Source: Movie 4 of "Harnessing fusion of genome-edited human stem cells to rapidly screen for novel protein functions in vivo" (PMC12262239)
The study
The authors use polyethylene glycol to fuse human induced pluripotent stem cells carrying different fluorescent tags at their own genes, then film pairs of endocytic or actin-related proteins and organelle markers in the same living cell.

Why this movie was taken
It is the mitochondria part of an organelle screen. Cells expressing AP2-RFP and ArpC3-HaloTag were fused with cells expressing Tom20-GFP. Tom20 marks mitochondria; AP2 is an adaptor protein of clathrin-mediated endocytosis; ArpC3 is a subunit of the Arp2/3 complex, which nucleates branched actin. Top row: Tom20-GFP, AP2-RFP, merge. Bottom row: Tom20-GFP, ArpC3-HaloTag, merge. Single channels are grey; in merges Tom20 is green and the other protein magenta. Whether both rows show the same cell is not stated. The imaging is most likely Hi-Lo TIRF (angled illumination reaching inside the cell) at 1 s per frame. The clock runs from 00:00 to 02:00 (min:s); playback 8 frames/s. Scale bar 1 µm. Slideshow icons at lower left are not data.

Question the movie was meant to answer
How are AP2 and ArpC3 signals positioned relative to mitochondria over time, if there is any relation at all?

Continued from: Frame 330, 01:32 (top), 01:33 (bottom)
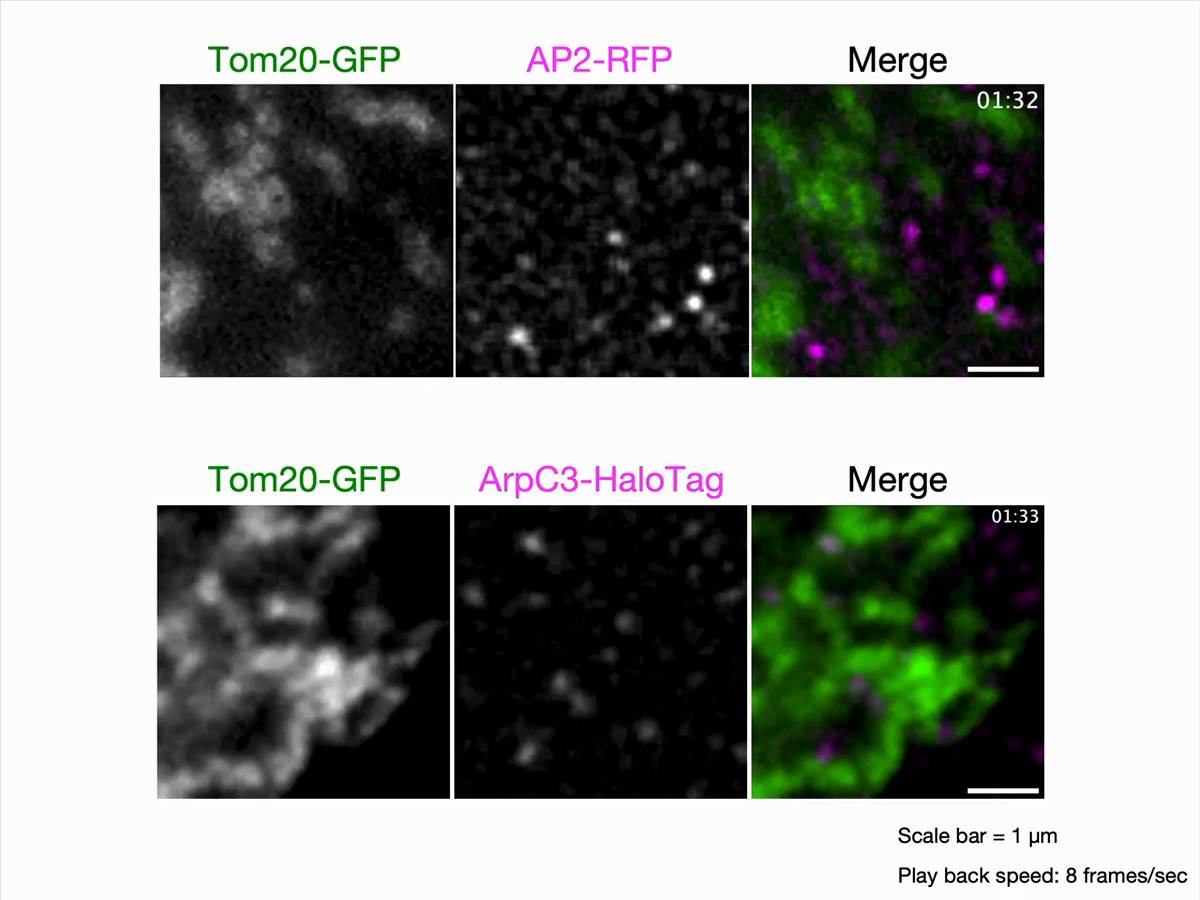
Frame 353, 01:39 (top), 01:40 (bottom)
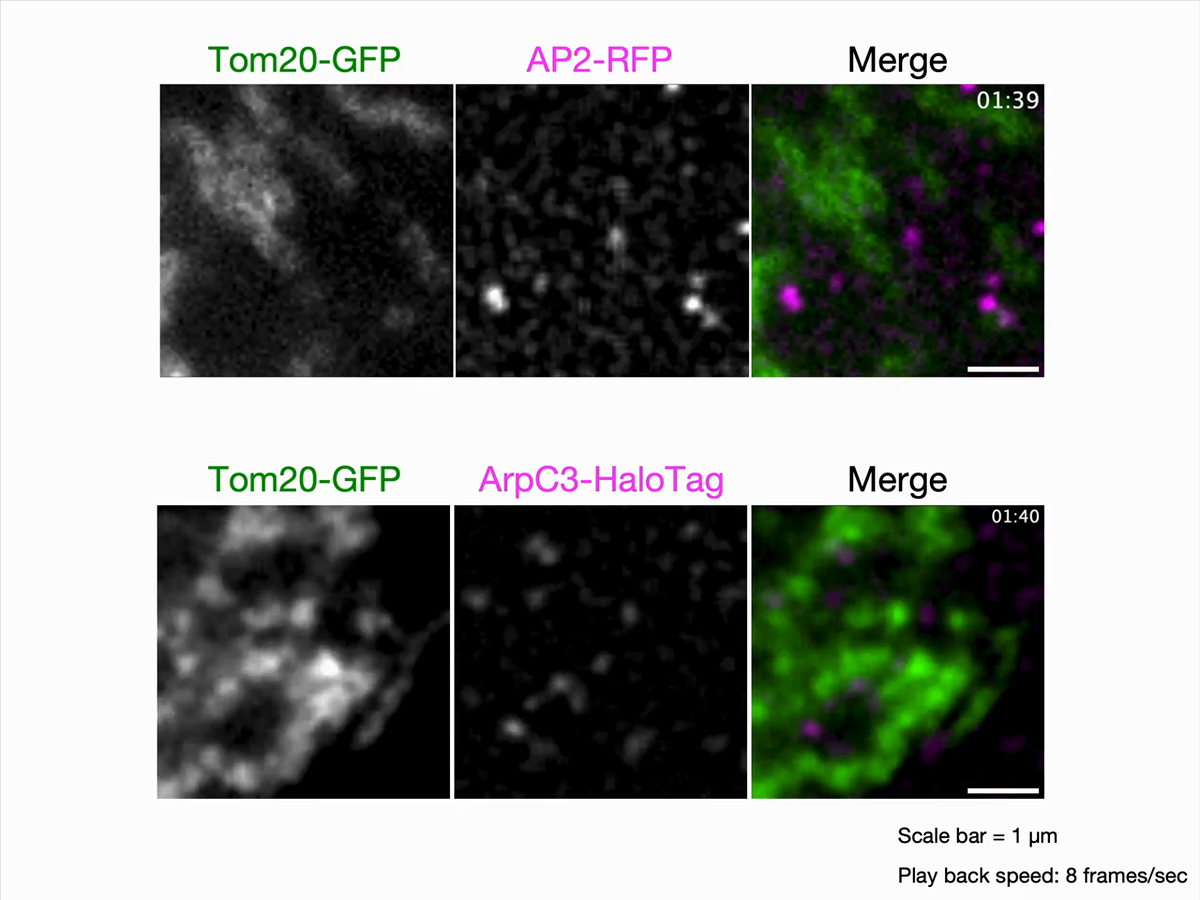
One AP2 structure is now travelling rather than only flickering. The punctum in mitochondria-free cytoplasm near the mitochondrion at the field's edge shifts about 0.8 µm from 01:32, at roughly 0.2 µm per second for the first three seconds and then in smaller steps in one direction, staying bright and ending slightly elongated. AP2 sites beside the round mitochondrial profile hold position, so drift of the whole field is unlikely. A coat sliding with its membrane is plausible, as is a chain of neighbouring sites. It heads toward that mitochondrion, but the visible Tom20 edge recedes and dims, so towing is unsupported. In the long-lived pair, the member farther from the round profile fades after about 01:37, while the nearer one persists.

The central ArpC3 site stays in place but spreads into a short arc by 01:40, probably as branched actin reorganises. A faint spot holds nearby from about 01:35. The lower patch creeps about 0.4 µm in small steps, and the upper spot loses much of its peak signal. Meanwhile, the marginal mitochondrial tubule thins and separates from the network, without a matching ArpC3 change.

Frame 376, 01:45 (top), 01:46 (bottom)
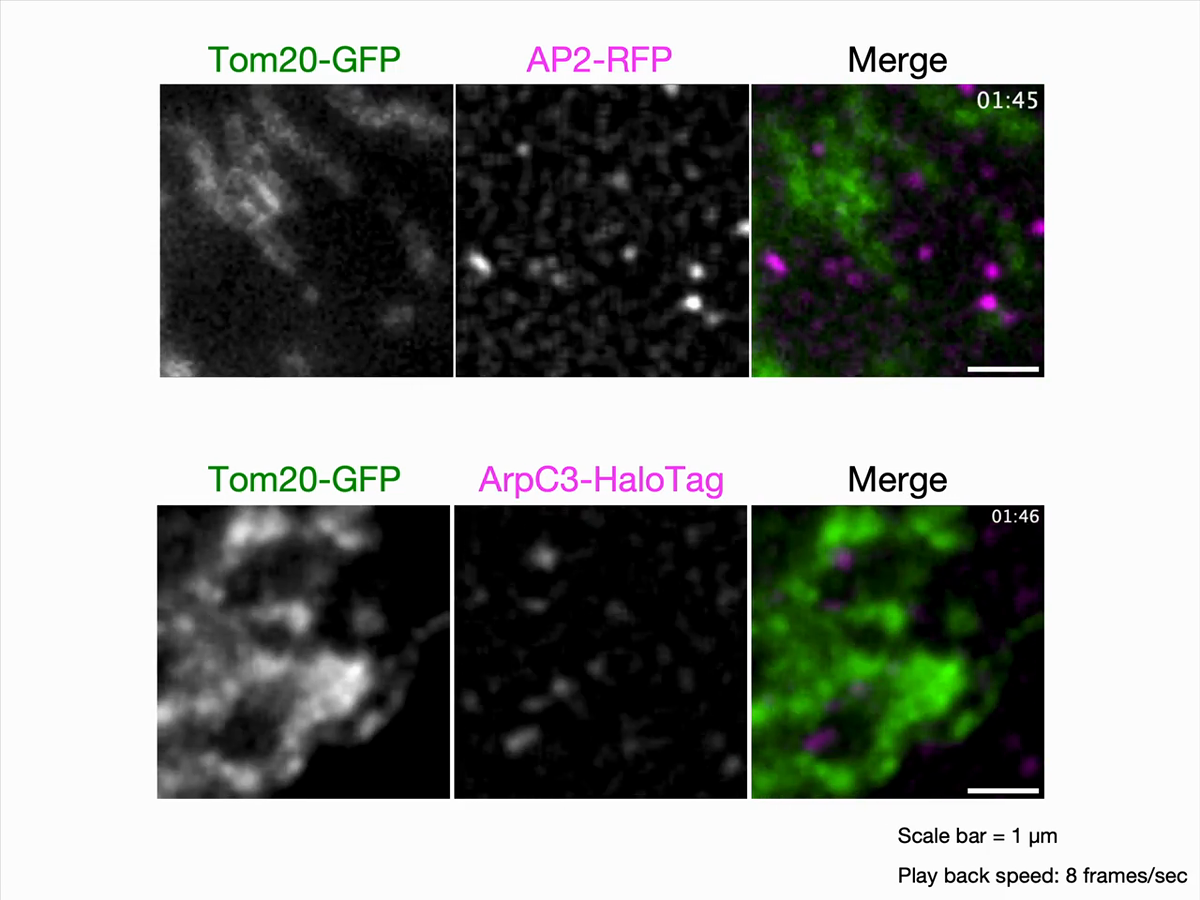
The travelling AP2 structure keeps going, covering about another 0.5 µm in the same direction. It broadens into a double shape near 01:42, becomes compact, then dims and elongates by 01:45. Sustained motion fits a coat carried by its membrane or an AP2-bearing vesicle, though a chain of sites remains possible. The mitochondrion at that edge has largely faded from view, so the organelle is not visibly pulling it. Beside the round profile, the nearer AP2 site holds while the farther one brightens briefly at 01:41 and again by 01:45, so its earlier fading was not a final loss. A small AP2 punctum also appears over the clump at 01:41 and persists, weakly, as the clump's looped tubules shift beneath it.

The central ArpC3 arc shrinks toward a compact spot in place, and the lower spot stretches into a short bar. The upper signal recovers from about 01:43, but about 0.2 µm from where it faded, so this is more likely new assembly beside the old site than the same structure brightening. All fit local branched-actin remodelling. Meanwhile the marginal mitochondrial tubule draws back against the network, making its earlier separation more likely bending than fission.

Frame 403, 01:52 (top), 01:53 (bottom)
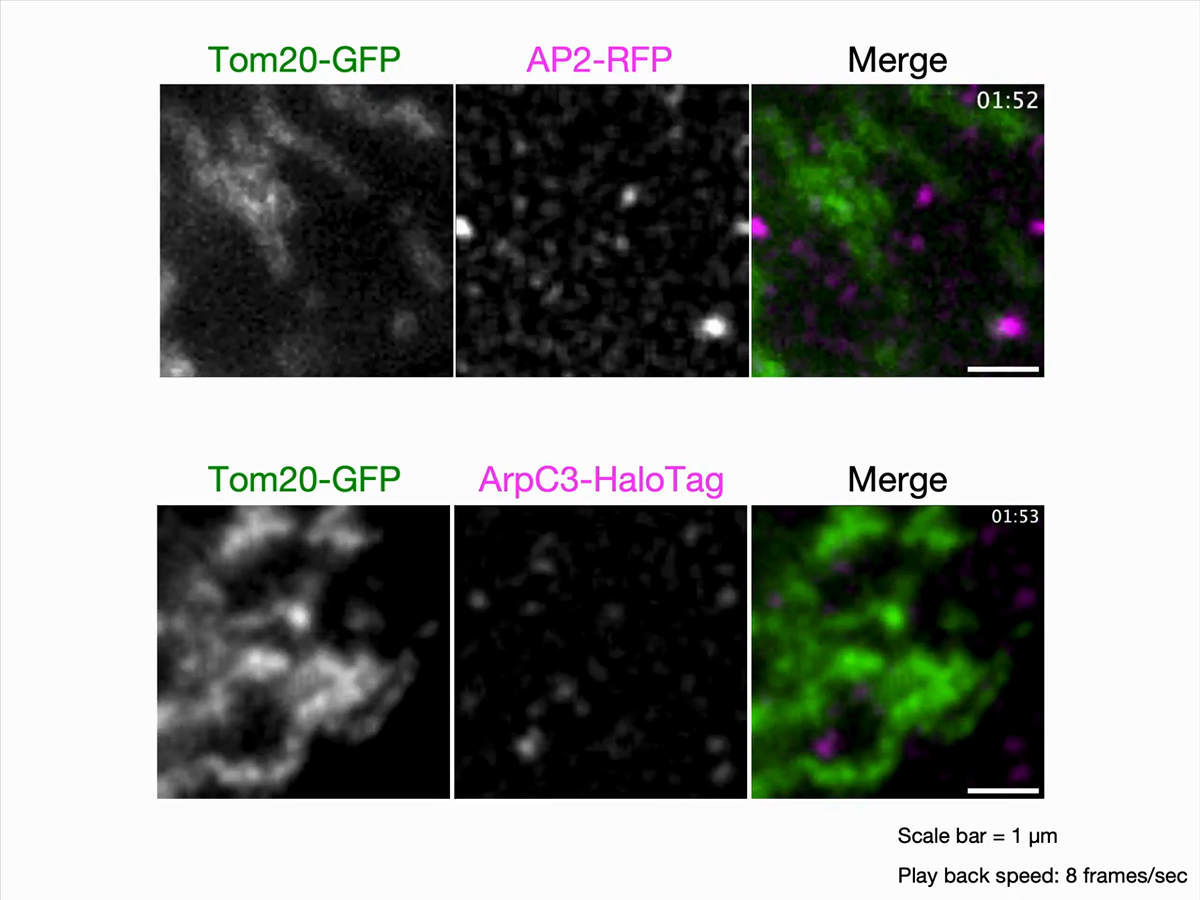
The AP2 sites beside the round mitochondrial profile reorganise into one bright structure. The farther member of the long-lived pair is lost by 01:47 and does not return. The nearer site and a faint neighbour form an adjoining doublet, and by 01:52 a single strong spot lies about 0.4 µm from where the nearer one stood. Merging coats, or the neighbour growing as the original disassembles, could explain this. The round profile also shifts slightly the same way, but less far, so coupling is not established. The travelling AP2 structure dims, brightens again and covers another 0.5 µm to the field's edge. Tom20 signal reappears along that edge but behind it, again giving no support to towing.

The upper Arp2/3 spot disperses by 01:53, while the lower bar contracts to a compact spot and the central site persists weakly. That contrast fits local branched-actin turnover better than a uniform focus change. The mitochondrial mass meanwhile separates visually into lobes, and its thin outer tubule shortens to a detached-looking stub, which could still be tilting rather than fission.

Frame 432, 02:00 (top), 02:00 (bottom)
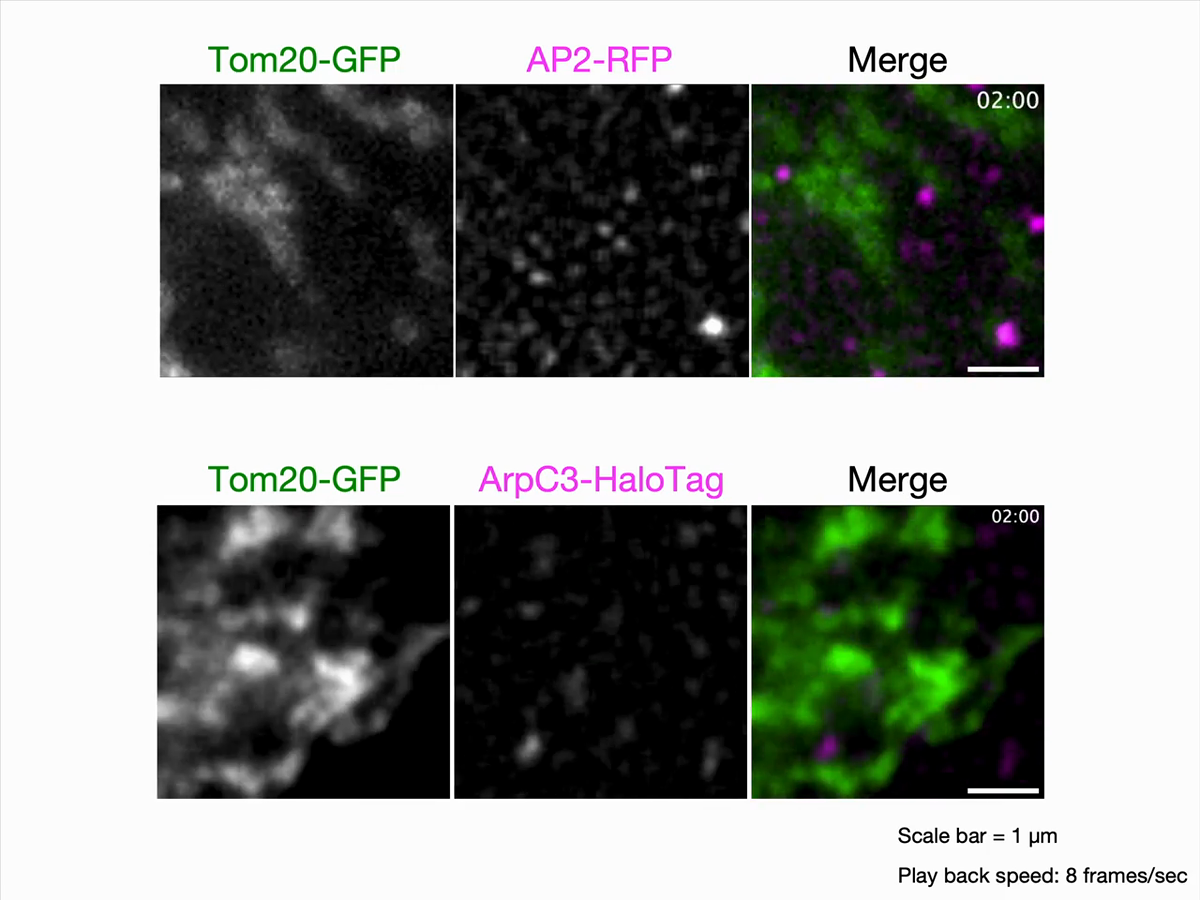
The mitochondrial margin stretches again as ArpC3 sites remain local. The detached-looking stub joins a thin, continuous tubule by about 01:58, which reaches the field's edge by 02:00. This fits bending or motor-driven extension better than completed fission. The central ArpC3 site drops to near background from about 01:54, leaving only diffuse traces around the gap. The lower spot elongates toward it around the same time, weakens, then is compact again in place, while two outer spots join into a bar. No matching motion links these changes to the tubule, so local branched-actin remodelling is likely, although the signal is now faint.

The single AP2 panel stops updating at 01:54, so only the merge is a guide to the last seconds. There, the strong AP2 site by the round mitochondrial profile wanders about 0.2 µm yet persists. The travelling structure is lost at the edge by 01:54, probably by leaving view, and a new punctum appears beside the clump by 01:58. Over two minutes, neither protein consistently follows mitochondria; overlap and brief proximity occur, but stable coupling is not shown.

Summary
The fused cells let mitochondria, marked by Tom20, be watched beside endocytic AP2 or Arp2/3, which nucleates branched actin. All three are dynamic, but on different patterns. Mitochondria bend, bead and lengthen within seconds: the outer tubule was looped at 00:00, beaded soon after, a smooth curve near 00:42 and a thin extension at 02:00, more like bending or tilting than fission. ArpC3 sites gained and lost signal largely in place. The bright gap site faded from about 00:34 to 00:41, a site rebuilt nearby was strong from 00:58 to 01:19, and it partly recovered from 01:31 before dropping out near 01:54. Local actin turnover is likely, though depth changes remain possible and overall dimming may include bleaching. AP2 puncta, probably clathrin-coated sites, came and went individually. A strong site persisted beside a small round mitochondrion, with shape changes and a reorganisation around 01:47–01:52, while another AP2 structure travelled to the field's edge between about 01:32 and 01:53.

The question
Answered for consistent association: neither protein follows mitochondria. Bright AP2 peaks fall inside the Tom20 outline about 10% of the time and ArpC3 peaks about 21%, against roughly 26% and 33% expected from the area covered, so neither is enriched there; the apparent avoidance is too weak to claim from one field each. In the companion Rab5 movie the same count gives about 61% for AP2 and 81% for ArpC3 against 13% of the area, so a real association would have shown. Timing agrees: ArpC3 spots stay local while mitochondria reshape (01:03, 01:33), an AP2 site at the clump's edge moves about 0.45 µm off it around 00:30 without the mitochondria following, and another that overlay a long mitochondrion for some twenty seconds leaves it by 01:23. AP2 beside the round mitochondrion remains a long-lived neighbour, but that site shifts and changes independently. The movie cannot exclude brief or rare contacts: mitochondria are crowded, angled illumination superimposes depths, and the panels of one second are not refreshed together.

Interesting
1. Arp2/3 returns repeatedly within about 0.4 µm of the same gap, for over half a minute the first time; in other hiPSC work ArpC3 at clathrin sites lasts about 25 s on average (PMC12956820). This could be a cortical or endosomal hotspot that restarts actin assembly. I am moderately sure of the recurrence, unsure of its cause. Volumetric imaging with F-actin, clathrin and endosome markers, plus Arp2/3 inhibition with CK-666, would test it.

2. One AP2 structure moves about 1.9 µm in roughly 20 s while neighbouring sites hold. It could be a coat sliding with membrane, an AP2-bearing vesicle or a chain of sites. I am fairly sure of the displacement, less of its being one object. Faster imaging with clathrin and a membrane marker, then microtubule depolymerisation, would help separate these.

3. AP2 by the round mitochondrion becomes a transient arc (01:02, 01:17) yet lasts. It may be a plaque or repeated coat assembly; mitochondrial influence is speculative. Super-resolution or correlative electron microscopy could show its structure, and comparing site lifetimes near and far from mitochondria in many cells would test the association.

